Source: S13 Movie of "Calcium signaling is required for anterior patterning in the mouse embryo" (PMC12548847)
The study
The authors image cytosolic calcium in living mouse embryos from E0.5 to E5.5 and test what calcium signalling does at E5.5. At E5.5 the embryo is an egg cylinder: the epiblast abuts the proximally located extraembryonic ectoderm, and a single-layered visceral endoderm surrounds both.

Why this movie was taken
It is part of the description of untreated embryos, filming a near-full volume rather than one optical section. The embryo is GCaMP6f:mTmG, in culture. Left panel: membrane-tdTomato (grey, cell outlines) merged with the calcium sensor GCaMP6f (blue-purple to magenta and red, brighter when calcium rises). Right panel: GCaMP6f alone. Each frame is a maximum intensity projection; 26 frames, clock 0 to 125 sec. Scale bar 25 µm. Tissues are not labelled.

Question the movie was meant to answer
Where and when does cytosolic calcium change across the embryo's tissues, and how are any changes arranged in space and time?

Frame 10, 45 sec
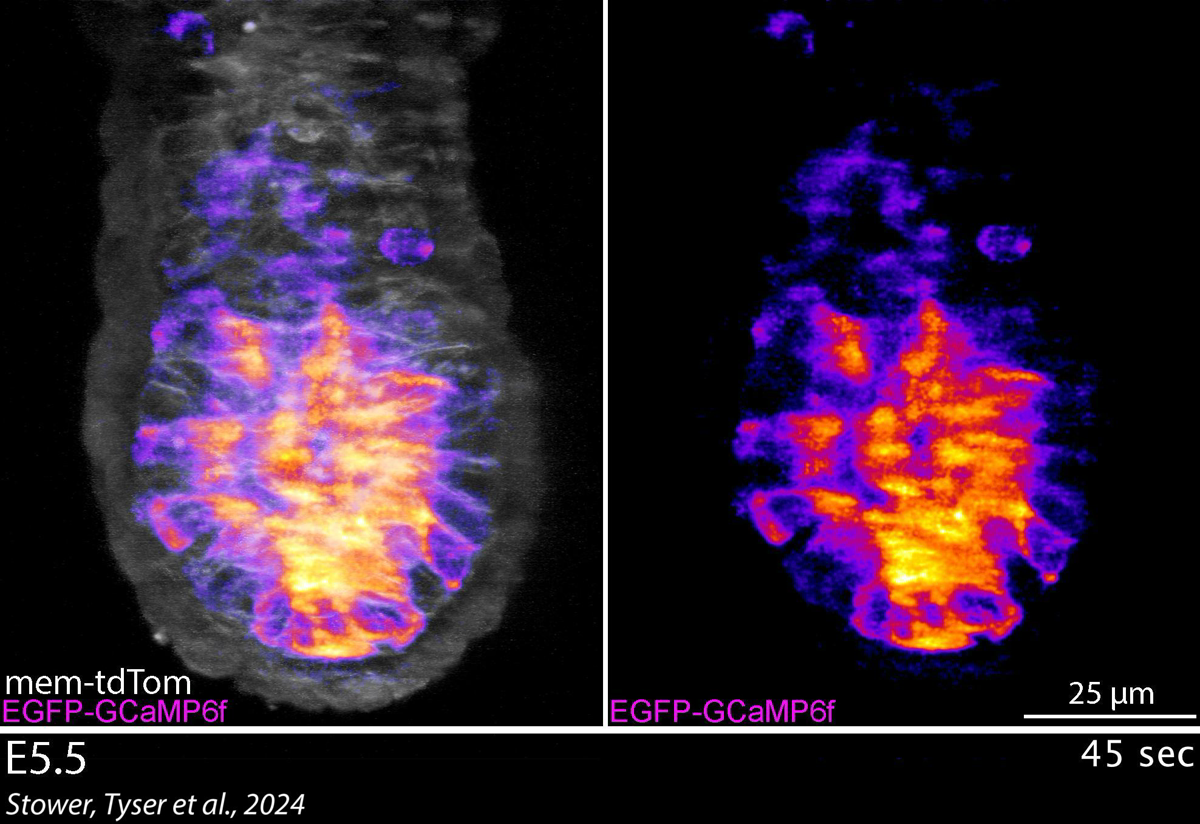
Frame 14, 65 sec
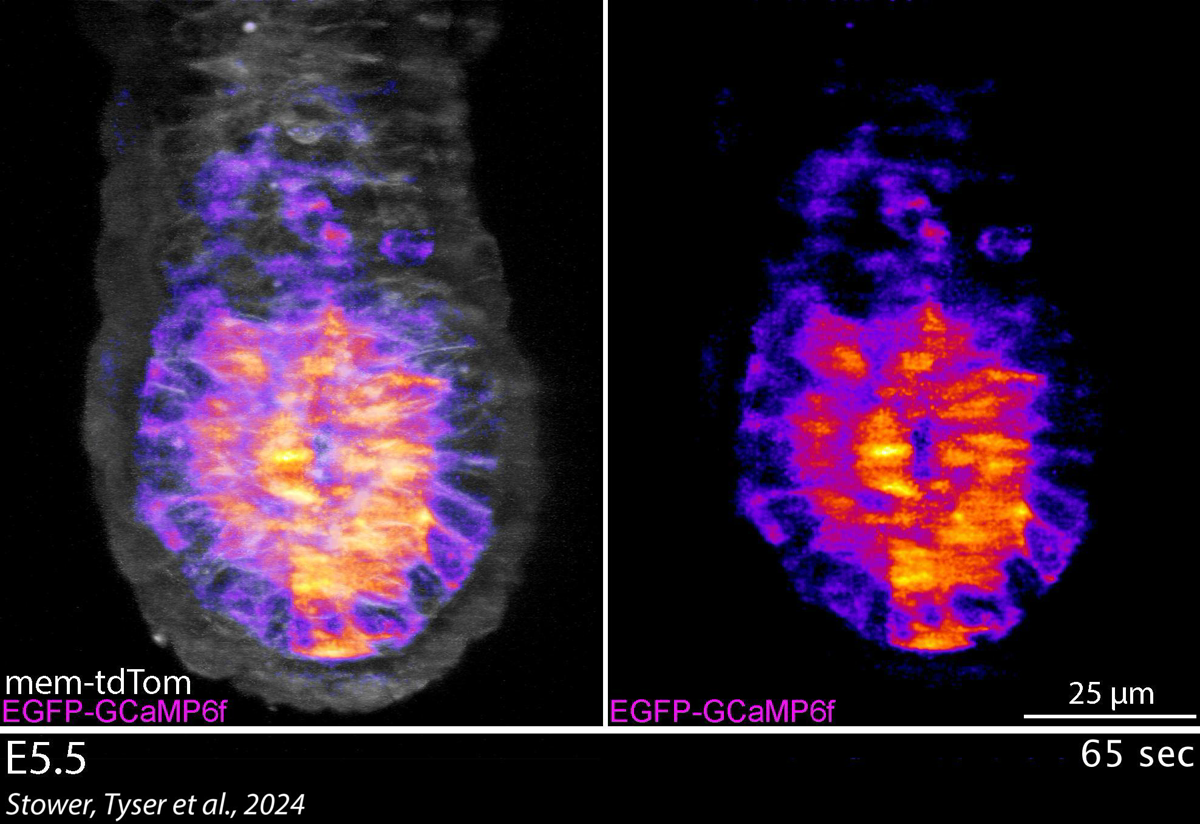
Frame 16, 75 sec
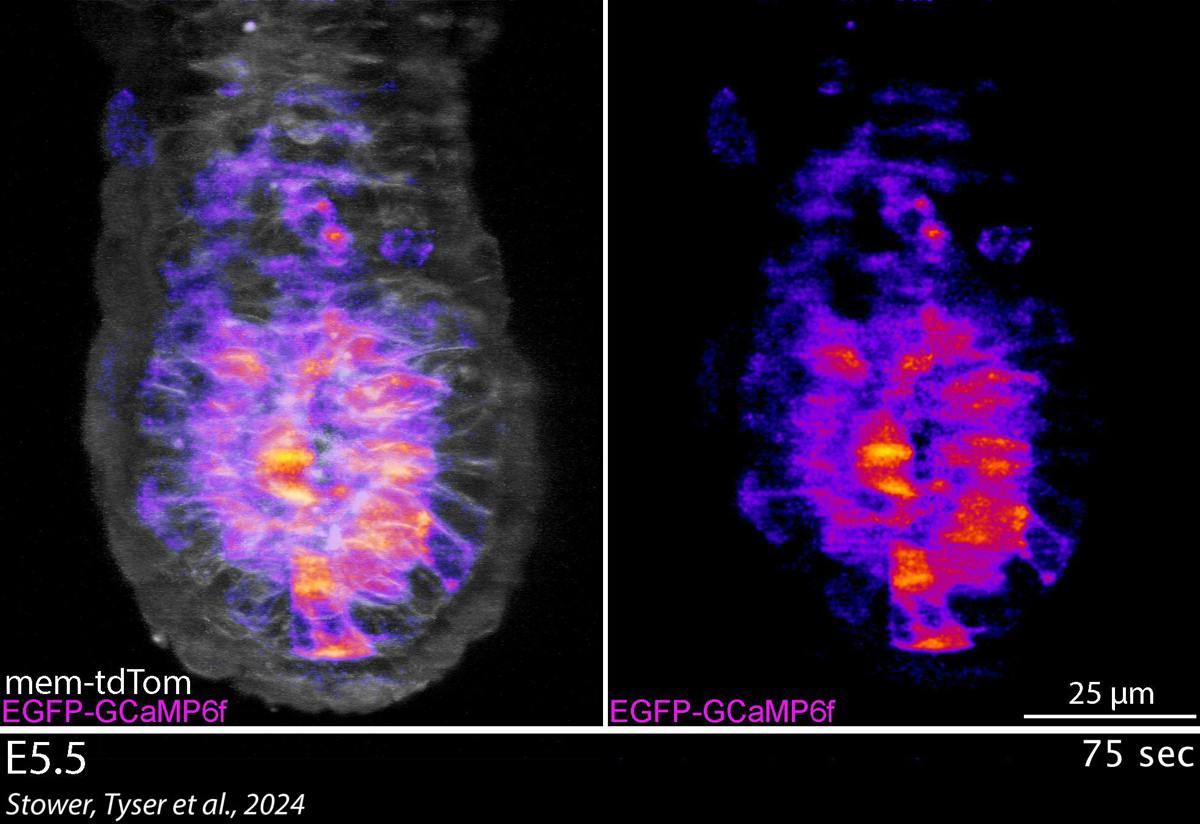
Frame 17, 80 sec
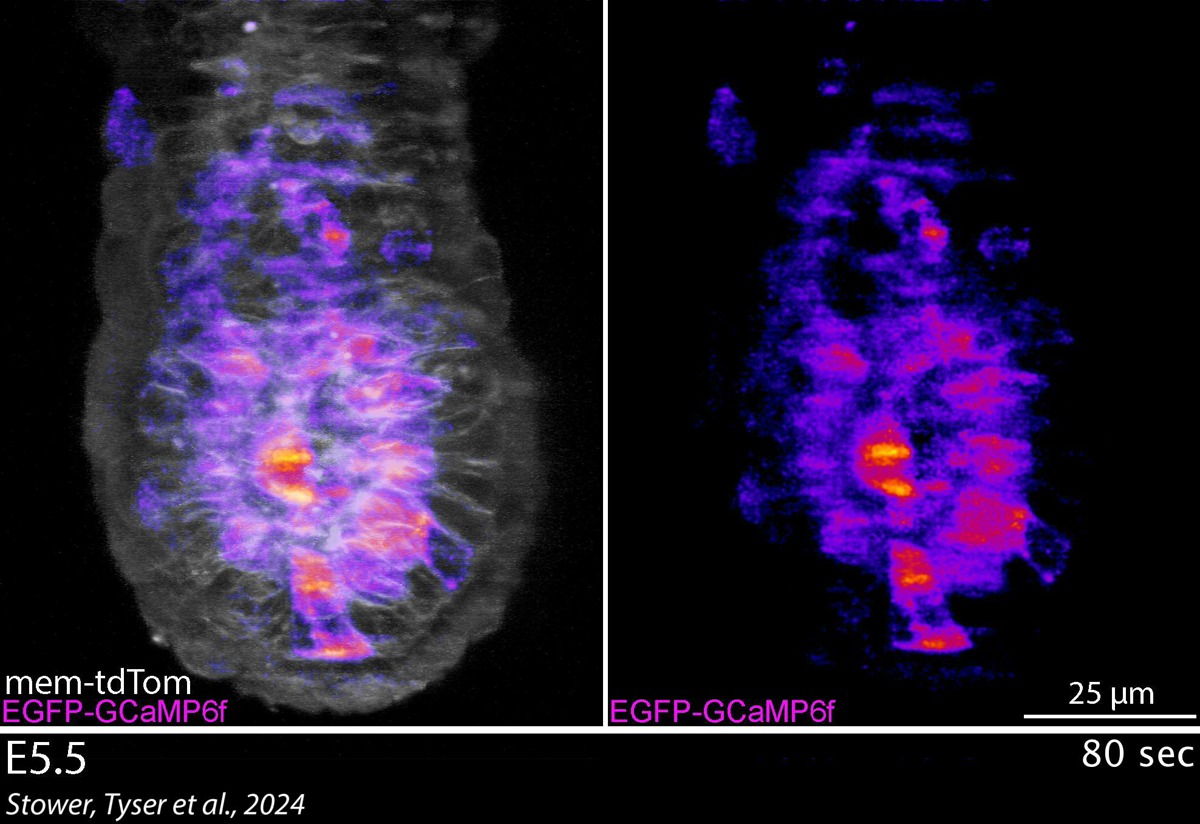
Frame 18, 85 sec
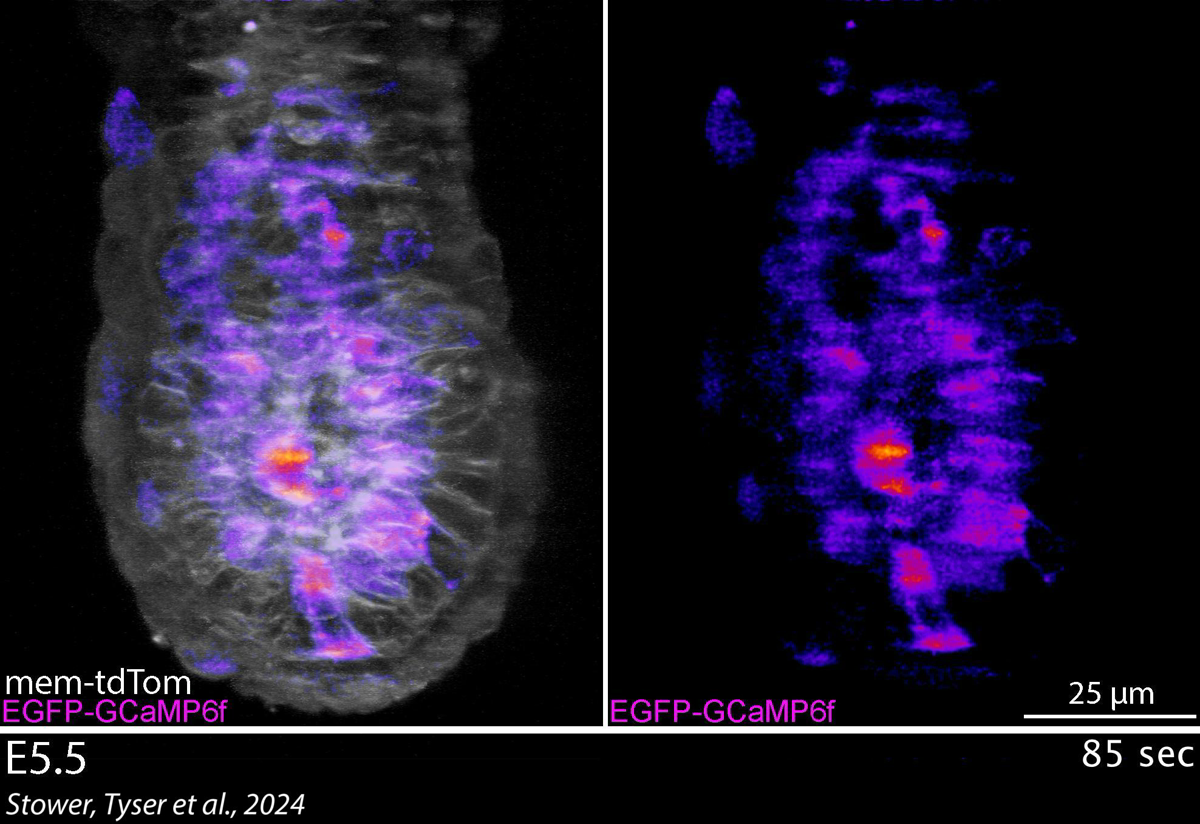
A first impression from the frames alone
A slow extraembryonic calcium rise starts during the epiblast surge, seems to advance proximally, and outlasts the surge. Seen: lit extraembryonic area grows from about 45 s and is still growing at 125 s, when the epiblast is almost dark. Diffuse signal thickens near the epiblast border first. More proximal bands become conspicuous around 75-85 s, and the most proximal ones, with a cell around a dark nucleus, around 105-125 s. Inference: this could be a delayed slow wave or relay at very roughly 0.5 µm/s, several times slower than spread within epiblast cells, perhaps carried by a diffusing ligand or slow IP3 exchange. Independent drift in activity, or a response to illumination, is also possible. The lone far-proximal transient at 40-60 s does not fit a simple ordered front.

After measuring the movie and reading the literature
Extraembryonic calcium rise, probably its own rhythm
In one mouse embryo the tissue beside the future body brightens with calcium during and after a calcium flash in that future body, but the rise began slightly before the flash and most likely reflects the tissue's own two-to-three-minute rhythm rather than a wave launched by it.

The test that would settle this, comparing extraembryonic ectoderm (ExE) activity after many epiblast waves with activity without them, cannot be run on the available clips. What follows rests on one embryo and one wave.

The ExE does brighten, and keeps brightening after the epiblast is dark. Its summed display signal climbs from 39 to 107 while the epiblast goes from 5 to 260 at 55 s and back to 6. Drift is under a pixel.

The start and direction are weaker. One cell near the border is lit by 15 s and a border domain turns on at 19 s, before the epiblast rise at 25 s. Part of the thickening at the border follows epiblast brightness. A midline column of tiles does light in proximal order, about 35 um in 90 s. In cell-sized domains of the ExE core, though, 0 of 3 segmentations give a significant relation between onset and distance (p 0.09-0.12). Including the overlying visceral endoderm gives 2 of 2 significant (p 0.03 and 0.013), so a weak trend remains possible. In S14, proximal ExE bands also brighten after an epiblast wave, but the band next to the wave falls back with it and onsets show no distance order.

The strongest comparison is with a silent epiblast. S10's second embryo has four ExE bouts, at 140, 280, 400 and 570 s, without a surge. S2 Fig Embryo 2, apparently the same embryo, plots staggered ExE bouts beneath a blank epiblast block. S9 also shows recurring ExE peaks; S12 shows no clear rhythm. The paper gives a period of about 3 min, local sequences and no directional bias. I infer, at about 65%, that this 125 s clip shows the upswing of an ordinary ExE bout overlapping an epiblast wave. Against this, the rise lasts longer than the bouts in S10, and the clip ends before any return to baseline. A causal link to the wave, and any carrier, are untested.

Time needs caution. All five Fig 4A panels match movie frames 21, 17, 13, 9 and 5, in reverse order and at a 20 s rather than 5 s step. The movie's direction is better supported, since signals rise faster than they fall and the membrane label dims, although S15 shows the opposite asymmetry. The 5 s step fits better with the reported 70 +/- 37 s wave duration, since this wave lasts about 75 s on that clock. I did not see raw timestamps.

Overall: a real rise, mostly known behaviour, and no good evidence for a relay launched by the epiblast.

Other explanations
1. Neighbour-to-neighbour spread within the ExE that happened to run proximally, independent of the epiblast: about 15%. For: ordered midline column; paper's local flows in both directions. Against: scattered onsets.
2. Epiblast wave triggers or recruits a slow proximal relay (ligand or IP3): about 10%. For: the midline column, the significant trend when exVE is included, and S14's proximal bands that rise from 20 to 92 and 28 to 59. Against: activity before the surge; 0 of 3 ExE-core segmentations significant; no order in S14; S14's band next to the wave falls back with it (29 to 61 to 20); bouts without a surge. Carrier untested.
3. Illumination response: about 8%. For: signal grows through the clip. Against: S10 embryo 2 and S9 oscillate without build-up on another microscope. No light-dose test exists here, and the clip's place in the recording is unknown.
4. Display, projection or drift artefact for the whole rise: about 2%. Overlap with epiblast light probably explains part of the border thickening; drift is below 1 px.
Cutting across all of these: if the movie rather than Fig 4A were reversed, the rise would be a decline before the surge. Kinetics and bleaching make this unlikely, not impossible.

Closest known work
Nearest: PMC12548847 (source, opened). Same: ExE oscillation in small sequential groups, including beside a silent epiblast. Left as new: only the description that in one clip an ExE rise overlaps and outlasts an epiblast wave, with a weak and unreplicated proximal trend.
PMC10874436 (opened, passages): chick marginal-zone calcium tracks through gap junctions, individual directions apparently random. Same: short-range extraembryonic calcium spread. Differs: species, timescale of hours, no epiblast flash as trigger.
PMC4980486 (opened, passages): Drosophila wing-disc slow InsP3R waves at about 0.76 um/s and local bursts at about 0.51 um/s. Same: order of apparent speed. Differs: tissue, mechanical trigger, clear front.

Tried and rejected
Band means and kymograph suggested a proximal front; tile onsets gave a pseudo-replicated correlation; cell-sized domains with permutation left it non-significant in the ExE core but p 0.01-0.03 with exVE included. The permutation treats domains as exchangeable and ignores remaining spatial correlation. Fig 4A was matched by eye because the figure is not available as a file. S12's proximal mean has no clear rhythm and includes bright proximal tissue. Rise/fall asymmetry as an arrow of time fails in S15 and is neutral in S12. S10's first and third embryos were not traced for ExE.

